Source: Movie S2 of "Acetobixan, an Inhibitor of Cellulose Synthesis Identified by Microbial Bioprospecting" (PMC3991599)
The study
The authors collect substances secreted by bacteria living inside switchgrass, and test what they do to root growth and cellulose synthesis in Arabidopsis thaliana seedlings.

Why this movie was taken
Two related Bacillus isolates, B. sp.-A and B. sp.-B, are compared by live imaging. Here, cells of a transgenic Arabidopsis seedling were exposed to the crude B. sp.-B secretion for 4 hr and filmed at the focal plane of the plasma membrane. Left panel (grey): RFP-TUA5, a tubulin that labels cortical microtubules. Middle panel (grey): YFP-CESA6, a subunit of the cellulose synthase complex. Right panel: merge, RFP-TUA5 red and YFP-CESA6 green. Frames are 5 s apart; the printed clock runs from 0 to 285 sec (58 frames in this file; the caption says 61). Scale bar 10 µm. The caption does not name the organ, and the movie has no untreated cell for comparison.

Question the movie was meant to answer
How do YFP-CESA6 and the cortical microtubules look and behave over about 5 min in cells exposed to this secretion?

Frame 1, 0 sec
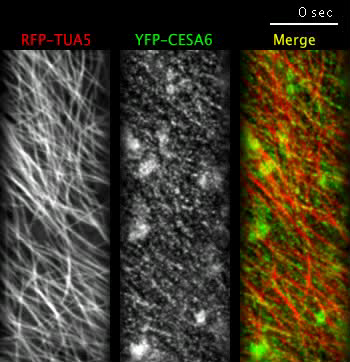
This plant cell is set up to build its wall: cellulose synthase complexes in the plasma membrane spin glucan chains into microfibrils, and cortical microtubules just beneath act as their guides. From other work, Golgi bodies assemble the complexes, vesicles deliver them preferentially beside microtubules, and polymerisation itself pushes each complex along at a few hundred nanometres per minute. YFP-CESA6 therefore reports where complexes sit and, over time, whether they are moving and probably synthesising; RFP-TUA5 shows whether the tracks are intact. The experiment asks whether 4 hr of B. sp.-B secretion has disturbed delivery, movement or guidance.

At this point the cell still has a dense microtubule array, so the secretion has not caused wholesale depolymerisation. Its filaments run mostly obliquely, with many crossings and some thick, probably bundled strands. CESA6 is still abundant at the cortex as crowded small puncta, a few lined up in short oblique rows roughly parallel to nearby microtubules, which suggests that guidance persists at least in places. The larger CESA6 bodies, 2–3 µm across, are probably Golgi just under the membrane, perhaps clustered or blurred by defocus. One frame cannot show motility, and without an untreated cell, none of these features can be credited to the secretion.

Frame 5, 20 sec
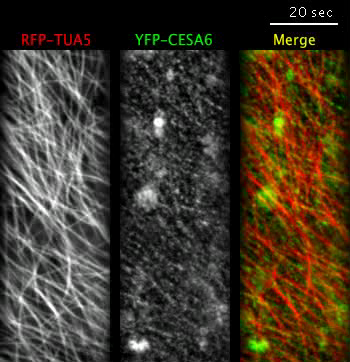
The cell's actin–myosin transport system is probably still running, because its CESA6-bearing bodies reshuffle within seconds under an almost stationary cortex. A diffuse body in the upper half of the cell resolves by 10–15 sec into two rounded, touching bodies, shifted roughly 2–3 µm, and another along one side brightens while shifting about 2 µm toward the upper end. Others along the cell edge and in the lower half fade by 10 sec, most likely by leaving the focal plane, while the brightest one near the lower end barely moves. This stop-and-go behaviour strengthens the Golgi interpretation; such speeds are far beyond those of synthesising complexes.

The plasma-membrane complexes hold their pattern, and the oblique CESA6 rows in the upper part stay in place. That is not evidence of stalling: at normal rates a complex would advance only about 0.1 µm in 20 sec, too little to judge here. The thick microtubule bundles also persist, with only minor rearrangement of finer filaments, so the guiding scaffold is stable on this timescale. Membrane puncta look slightly dimmer, probably because each frame is scaled to its brightest bodies, so brightness alone says nothing about loss of complexes.

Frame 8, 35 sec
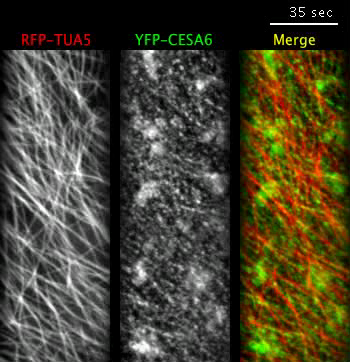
The cell keeps cycling its CESA6-rich bodies, probably Golgi, through the cortical layer. The bright pair in the upper half dims by 30 sec and is replaced by a looser group of fainter bodies; others emerge near the upper end, along one side and in the lower half, while the long-lived body at the lower end spreads only at 35 sec. A ring about 1.5 µm wide beside the former pair fits a Golgi stack seen face-on, since CESA at cisternal rims gives this shape in other work. Transport and docking thus probably continue, but no delivery to the membrane can be resolved.

The membrane complexes keep their oblique rows in the upper part. Their puncta look brighter again as the brightest bodies fade, which is what frame-by-frame display scaling would produce, so it should not be read as new insertion across the whole cortex.

The microtubule array stays largely fixed, although one steep strand in the lower half loses intensity along its upper part, perhaps through depolymerisation or unbundling.

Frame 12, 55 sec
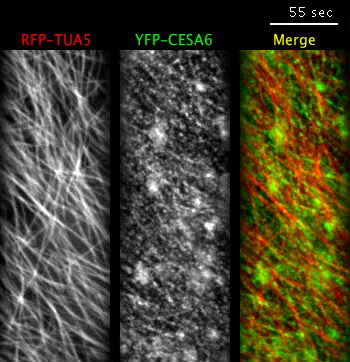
Organelle traffic remains brisk beneath a steady membrane, so 4 hr of secretion has not stopped these CESA6 bodies, probably Golgi, from moving. The bodies at both ends of the cell disperse or leave the cortex over 10–20 sec. In the upper half, two neighbours draw together by 45 sec and look like one by 55 sec, through convergence or one sinking out of focus. Compact bodies brighten near the middle and along one side at 50–55 sec. By contrast, a compact body of about 1.5 µm near the upper end holds its place beside a thick microtubule strand, probably paused or tethered, though chance overlap is possible.

The complexes in the oblique mid-cell rows stay put, as expected even for active synthesis over 20 sec. The microtubule array is mostly stable, but a short steep strand in the lower half fades progressively, showing local turnover by depolymerisation, unbundling or a slight shift out of focus.

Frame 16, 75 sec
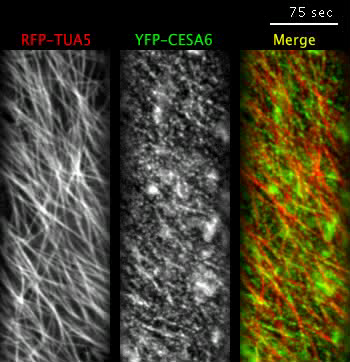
The cell is still synthesising along its oblique rows, judging by its membrane complexes: compared with the start, the puncta pattern has separated into two opposite displacements along the oblique axis, about 0.4 µm each way in 75 sec. That is roughly 0.35 µm/min, close to the 300–350 nm/min of untreated Arabidopsis hypocotyls in other work (PMC3952479). Drift cannot carry complexes in opposite directions, and the microtubule pattern does not split this way.

CESA6 bodies, probably Golgi, meanwhile move out from under patches of membrane. A body in the lower half brightens at 60 sec, then thins and is gone by 75 sec, leaving oblique CESA6 rows. One lies along a microtubule strand that has itself become more distinct, supporting local guidance. The rows were probably masked before, since delivery or synthesis is unlikely to build them in 10–15 sec. Nearer the lower end, a shallower row has no obvious matching strand, so alignment with current microtubules may be incomplete.

The body near the upper end that seemed paused has gone by 65 sec, so any tether was brief. Another persists mid-cell, and a ring-like body emerges beside it by 70–75 sec, again fitting a face-on Golgi stack.

The microtubule array holds its overall orientation, with local changes in strand intensity.

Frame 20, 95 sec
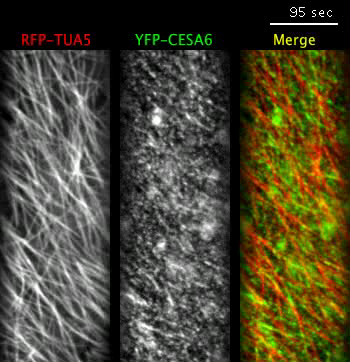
The cell is turning over its cortical population of CESA6 bodies, probably Golgi, with departures outweighing arrivals. The ring-like mid-cell body fades by 85-90 sec, and its compact neighbour and the large diffuse body in the lower half are nearly gone by 95 sec. A body along one side softens in place, suggesting that it is sinking out of focus. Meanwhile, a patch near the upper end condenses into a bright body about 1.5 µm across, and a smaller one appears mid-cell at 90 sec.

Between these bodies, membrane complexes keep the same oblique rows, including the row beside the lower-half microtubule strand. A short, steep row near it looks longer and brighter by 95 sec. Synthesis would move complexes only about 0.1 µm in this time, so unmasking, focus or perhaps fresh delivery is likelier.

The microtubule array keeps its orientation, while a mid-cell bundle and a bright crossing near the lower end weaken, consistent with local remodelling or slight defocus.

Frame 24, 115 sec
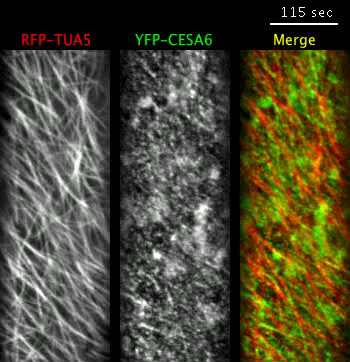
The cell is gathering its CESA6 bodies, probably Golgi, into a file along one side, where the population had been thinning. The diffuse body there spreads toward its neighbours by 100 sec, becomes an elongated cluster by 105 sec, and is a nearly continuous column about 7 µm long by 115 sec. The softening I read as sinking was therefore not a lasting departure. The column runs steeper than most nearby microtubules, so the bodies have probably collected along an actin cable or cytoplasmic strand, though actin is unlabelled here.

The bright body near the upper end fades from 105 sec, while others appear 2–3 µm away, through movement or replacement. A rounded CESA6-poor gap beside them may be an unlabelled organelle.

The oblique membrane row in the upper half persists, but the steep lower-half row that had brightened is dim again, favouring focus or masking over lasting delivery. The microtubule array keeps its overall orientation, with minor local intensity changes.

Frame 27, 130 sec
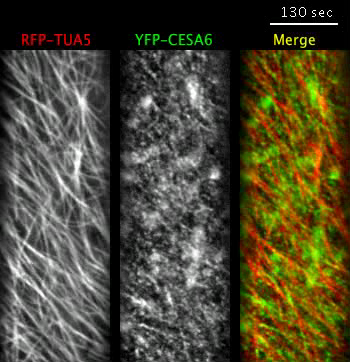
The cell lights up its file of CESA6 bodies, probably Golgi, in turn rather than moving it as a train. The column's upper part fades from 120 sec while its lower part brightens, so by 130 sec the file lies about 4 µm nearer the lower end. Its members, however, sit at nearly fixed sites 3–4 µm apart: the upper ones dim in place and a new one appears at the lower tip by 125–130 sec. Stacks rising and sinking in sequence would do this, and quick hops between sites could too; a shared actin cable remains possible but is not shown. Near the upper end, other bodies merge into an elongated cluster beside a thick microtubule strand, whereas a compact mid-cell body at the edge stays put, so local exchange and pausing coexist.

In the membrane, the steep lower-half CESA6 row regains brightness from 120 sec in the same place. Its repeated reappearance supports a persisting row seen intermittently through focus or masking, though new delivery there is not excluded.

The microtubule array holds its main orientation; a mid-cell strand crossing it at the opposite tilt becomes clearer by 125–130 sec, through growth, bundling or a slight focus change.

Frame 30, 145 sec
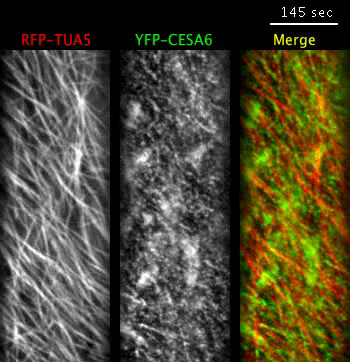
The cell keeps its file of CESA6 bodies, probably Golgi, at fixed sites: the lower tip and the member above it hold their places through 145 sec while the upper part is lost and the file dims after 140 sec. That again fits stacks entering and leaving the cortical layer in turn. Elsewhere traffic continues. The compact body at the mid-cell edge fades over 10 sec, ending its pause, and the elongated cluster near the upper end disperses, while compact bodies brighten mid-cell and across from the file. A diffuse arc in the upper half draws up onto a thick microtubule strand by 140 sec, perhaps tethering there; the strand was already bright before the overlap, so bleed-through is unlikely.

As the upper cluster clears, an oblique row of membrane CESA6 beneath it becomes distinct, again probably unmasked rather than newly built. The microtubule array keeps its orientation, though one oblique bundle along the cell side brightens, possibly by bundling or focus.

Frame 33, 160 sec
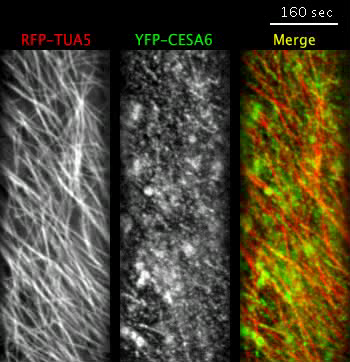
The cell breaks up its file of CESA6 bodies, probably Golgi, one member at a time. The lower part fades by 150 sec, while one compact body higher up holds its place and dims only by 160 sec, as expected if bodies leave the cortical layer independently.

Elsewhere arrivals continue. A rounded body about 1.5 µm wide appears mid-cell at 155 sec and sharpens by 160 sec at the end of a thick microtubule bundle, within 1 µm of where another compact body sat from about 50 to 90 sec. The site may favour pausing, though overlap could be chance. Others brighten near the lower end. The diffuse body on the upper-half strand fades by 155 sec, so any tethering was brief.

Several short oblique membrane rows persist, including the shallow one near the lower end. Across the cell, CESA6 puncta now match the microtubule pattern of about 2 min earlier better than the present one. Complexes thus probably keep following paths set by earlier microtubules while the array remodels above the old tracks' positions. The array keeps its orientation, but the upper-half steep strand becomes more continuous and a bright lower-half strand dims, consistent with local bundling, turnover or slight focus change.

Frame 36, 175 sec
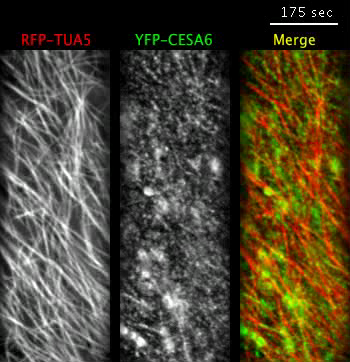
The cell holds one CESA6 body, probably a Golgi stack, in place while its neighbours turn over. The compact mid-cell body at the end of the thick microtubule bundle has barely shifted in 20 sec. That makes a pause or tether more plausible, though still unproven. By contrast, the diffuse patch and a rounded body in the lower half fade by 170 sec, bodies near the upper end clear, and a small body in the lower half enlarges into a branching cluster by 170–175 sec, through arrivals or rising stacks.

With less organelle signal over the upper end, membrane puncta stand out there; near the lower end a steep CESA6 row sharpens, probably by unmasking or focus.

Most of the microtubule array stays fixed, but a short strand about 4 µm long becomes distinct mid-cell, crossing the main orientation. Typical plant microtubule growth, around 5 µm/min, would add little more than 1 µm in 15 sec, so bundling or a move into focus probably contributes. The upper-half steep bundle dims along its lower part.

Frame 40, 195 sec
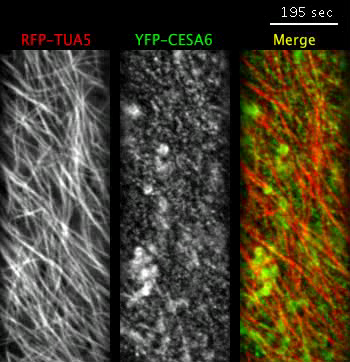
The cell gathers CESA6 bodies, probably Golgi stacks, into one cortical cluster in its lower half while others disperse. A patch that was diffuse at 175 sec resolves by 190–195 sec into several bright, touching bodies spanning about 7 µm, through arrivals, rising stacks or both. The neighbouring branching cluster dims from 190 sec, as do bodies near the lower end, but no body can be followed from one group to the other.

The compact body at the end of the mid-cell microtubule bundle has now held its place for about 40 sec, dimming slightly, which makes prolonged pausing likelier. Beside it, another body becomes an oval ring by 185–190 sec, then fades, again fitting a Golgi stack seen nearly face-on.

The short crossing microtubule strand persists, so it was not momentary flicker. A curved lower-half strand becomes distinct by 195 sec, probably through bundling or focus, while the main array stays oblique. Short mid-cell membrane CESA6 rows remain in place, as expected: their complexes creep both ways along the rows at about 0.35 µm/min, too slowly to shift a row visibly in 20 sec.

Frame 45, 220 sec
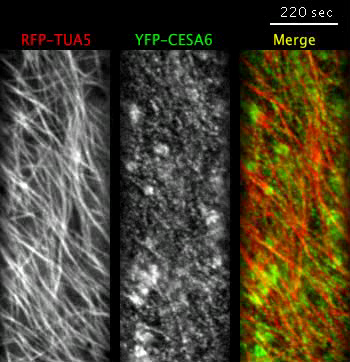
The cell keeps some CESA6 bodies, probably Golgi stacks, parked while it exchanges others. The lower-half cluster stays in place but loses its upper members by 210-215 sec, its outline loosening as stacks sink or leave one by one. Others brighten at the lower end from 205 sec and along the opposite side from 210 sec. The compact body at the end of the mid-cell microtubule bundle has now held for about 65 sec, strengthening the case for pausing or tethering. A neighbour toward the upper end also stays put and looks ring-like by 220 sec, again fitting a face-on stack.

Microtubules remodel locally within a stable oblique array. The curved lower-half strand fades by 210 sec, and the short crossing strand weakens, probably through depolymerisation or defocus. A steep lower-half strand brightens, its lower end reaching about 1 µm further, compatible with growth, though bundling is possible. Just above the cluster, a short oblique CESA6 row runs close to a microtubule, consistent with guidance, although rows elsewhere fit earlier microtubule positions better than present ones.

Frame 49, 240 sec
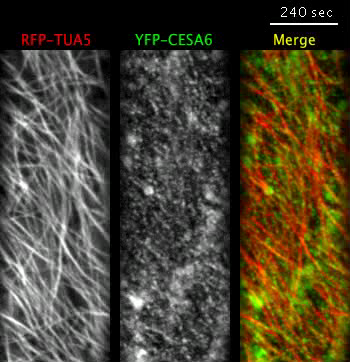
The cell clears most of its parked CESA6 bodies, probably Golgi stacks, from the cortex while retaining a few. The lower-half cluster loses its upper members by 235 sec, leaving one compact bright body, and the ring-like stack toward the upper end fades by 235 sec, ending its pause. The body at the end of the mid-cell microtubule bundle has now held for about 85 sec, so retention appears to vary between stacks, though what anchors it is unknown.

In the lower half, diffuse CESA6 signal gathers from 230 sec and forms an arc by 240 sec around a gap about 3 µm wide. Tubulin is also sparse there, so an unlabelled organelle, perhaps a plastid, may be pressing against the cortex and displacing CESA6-bearing cytoplasm around it.

The oblique membrane row above the former cluster persists beside its microtubule, continuing to support guidance. The steep strand's lower end shows no clear further advance, leaving sustained growth unsupported; the overall array stays oblique.

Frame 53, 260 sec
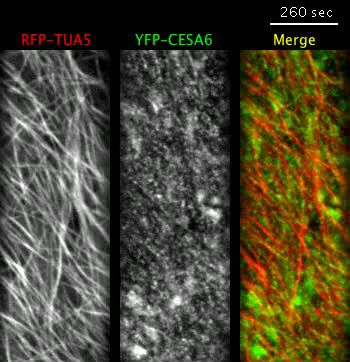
The cell releases its longest-parked CESA6 body and resolves diffuse cortical signal into discrete bodies, probably Golgi stacks. The mid-cell body beside the microtubule bundle end dims from 245 sec and is lost by 255 sec, after a stay of about 95 sec, so even prolonged retention is reversible. The nearby tubulin spot also weakens, but tubulin signal rises and falls slightly with CESA6 bodies across this cell, so shared focus or leakage between the channels is likelier than lost attachment.

The lower-half arc breaks into rounded bodies by 245 sec. Most then fade, but one at its lower end becomes compact by 260 sec beside the steep microtubule strand. The tubulin-poor gap outlasts the arc, so the arc was probably passing stacks rather than cytoplasm held around an organelle, as I suggested. Another bright body forms along the side by 250 sec, joined by two smaller ones.

The steep strand now looks several micrometres longer, but the added stretch brightens gradually along its whole length, over a faint strand already there, instead of filling in from an advancing tip. Bundling or a focus change is therefore likelier than growth of one microtubule. An oblique membrane CESA6 row above persists.

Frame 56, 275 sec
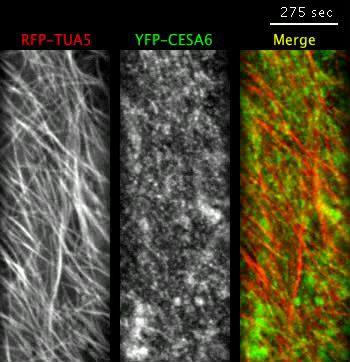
The cell is again collecting CESA6 bodies, probably Golgi stacks, at the cortex in its lower half, while a few stay parked. Near the lower end, scattered bodies become a bright, irregular column about 8 µm long by 275 sec, through arrivals or stacks rising into focus. The compact body beside the steep microtubule strand barely shifts, consistent with a pause there. One neighbour brightens at 265 sec and fades, while another sharpens about 3 µm from the parked body by 275 sec. Both are visible at 270 sec, so this looks like exchange of separate stacks rather than one travelling. Along the side, the large body also holds its place while its smaller companions fade.

An oblique membrane CESA6 row in the lower half becomes more continuous where faint puncta already lay, so focus or unmasking is likelier than new synthesis.

The steep strand shows little further extension, so sustained growth remains unproven. A thin transverse microtubule mid-cell is lost by 275 sec, through depolymerisation or defocus, within an otherwise stable oblique array.

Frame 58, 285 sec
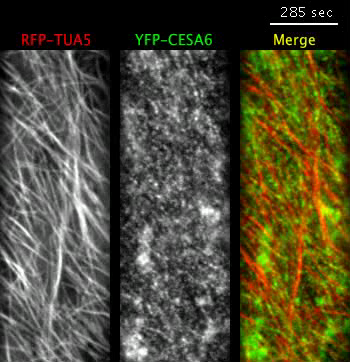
The cell ends the recording still exchanging CESA6 bodies, probably Golgi stacks, at its cortex. Along one side of the lower half, a faint body becomes a file about 5 µm long by 280 sec, then a compact bright body dominates its lower part by 285 sec. Stacks moving together or rising in turn would both fit. The body parked beside the steep microtubule strand fades, ending its pause, while its neighbour 3 µm away and the large side body stay put. The column near the lower end loses its upper part.

The microtubule array remains oblique and dense. One mid-cell bundle brightens along its lower branch, through bundling or focus, and the steep strand does not extend. Few individual strands of the first frame survive in place, so the array keeps its orientation while its microtubules largely turn over or rebundle.

Over 285 sec, membrane complexes creep both ways along the oblique axis at about 0.35–0.4 µm/min, early and late alike, so they are most likely synthesising cellulose at a normal rate (346 ± 110 nm/min in untreated seedlings, PMC6161165). Untreated cells filmed alongside are still needed to judge a modest effect of the secretion.

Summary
The cell makes cellulose with membrane complexes that contain CESA6. In other work, Golgi-derived vesicles deliver these complexes, microtubules guide them, and glucan polymerisation drives them. From 0 to 285 sec, crowded CESA6 puncta remained across the cortex, with short oblique rows, clearest around 75 and 145 sec. The complexes crept in both directions along the oblique axis at about 0.35–0.4 µm/min throughout. Larger CESA6 bodies, probably Golgi stacks and clusters, kept exchanging. A file along one side (105–145 sec) lit up in turn at nearly fixed sites and broke up by 160 sec; a lower-half cluster (190–220 sec) dispersed by 240 sec. One body stayed beside a microtubule bundle for about 95 sec before leaving by 255 sec. The microtubule array stayed dense, its average axis changing by only a few degrees, but "stable" holds only over tens of seconds: little of the initial strand pattern remained by 4–5 min. CESA6 puncta matched where microtubules had run 1.5–3 min earlier better than where they ran at the time. Late CESA6 rows are less distinct, through remodelling, focus or overlying bodies. Brightness appears rescaled in each frame, so bleaching and total CESA6 cannot be judged.

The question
The movie answers most of it. After 4 hr of B. sp.-B secretion, CESA6 is still abundant in the membrane, and its complexes move both ways along the oblique axis at a speed within the untreated range of other work (300–350 nm/min in hypocotyls, PMC3952479; 346 ± 110 nm/min, PMC6161165). They are therefore most likely synthesising. CESA6 bodies remain mobile with pauses, and microtubules keep a dense oblique array whose strands turn over. In the companion movie of a cell given B. sp.-A secretion, membrane puncta are sparser, CESA6 lies mostly in ring-like bodies and small compartments, and I could find no such two-way creep in the 105 sec available. This suggests that the two secretions differ, but it is one cell each, and focal depth could contribute. Without an untreated cell, no modest change in speed or density can be credited to the secretion.

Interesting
1. CESA6 bodies stayed for very different times, from seconds to about 95 sec beside a bundle end (155–250 sec), within 1 µm of where another had sat from 50 to 90 sec. Microtubules might tether Golgi for local delivery. Pausing is fairly sure and re-use of the site is seen; tethering is not shown, because tubulin signal rises slightly with bodies everywhere, probably through leakage or shared focus. Test with a Golgi marker, comparing pause positions with randomised microtubule positions, then with oryzalin or latrunculin.

2. A steep lower-half microtubule strand became prominent and several micrometres longer between 220 and 285 sec. The added stretch brightened all along, so bundling or focus is likelier than growth, and a shift of the whole array toward longitudinal order has little support. Test with z-stacks, plus-end markers such as EB1, and longer filming of treated and mock cells.

3. CESA6 rows lag behind the microtubules. The best match is with microtubules 1.5–3 min earlier, in all parts of the cell, and a shallow row near the lower end kept its place from 75 to 220 sec without an obvious matching strand. Complexes probably keep to paths laid down earlier, perhaps along existing microfibrils, while the microtubules move on. The lag is fairly sure for this cell; its cause is a guess. Test with untreated cells, bleaching of rows, and acute microtubule depolymerisation.

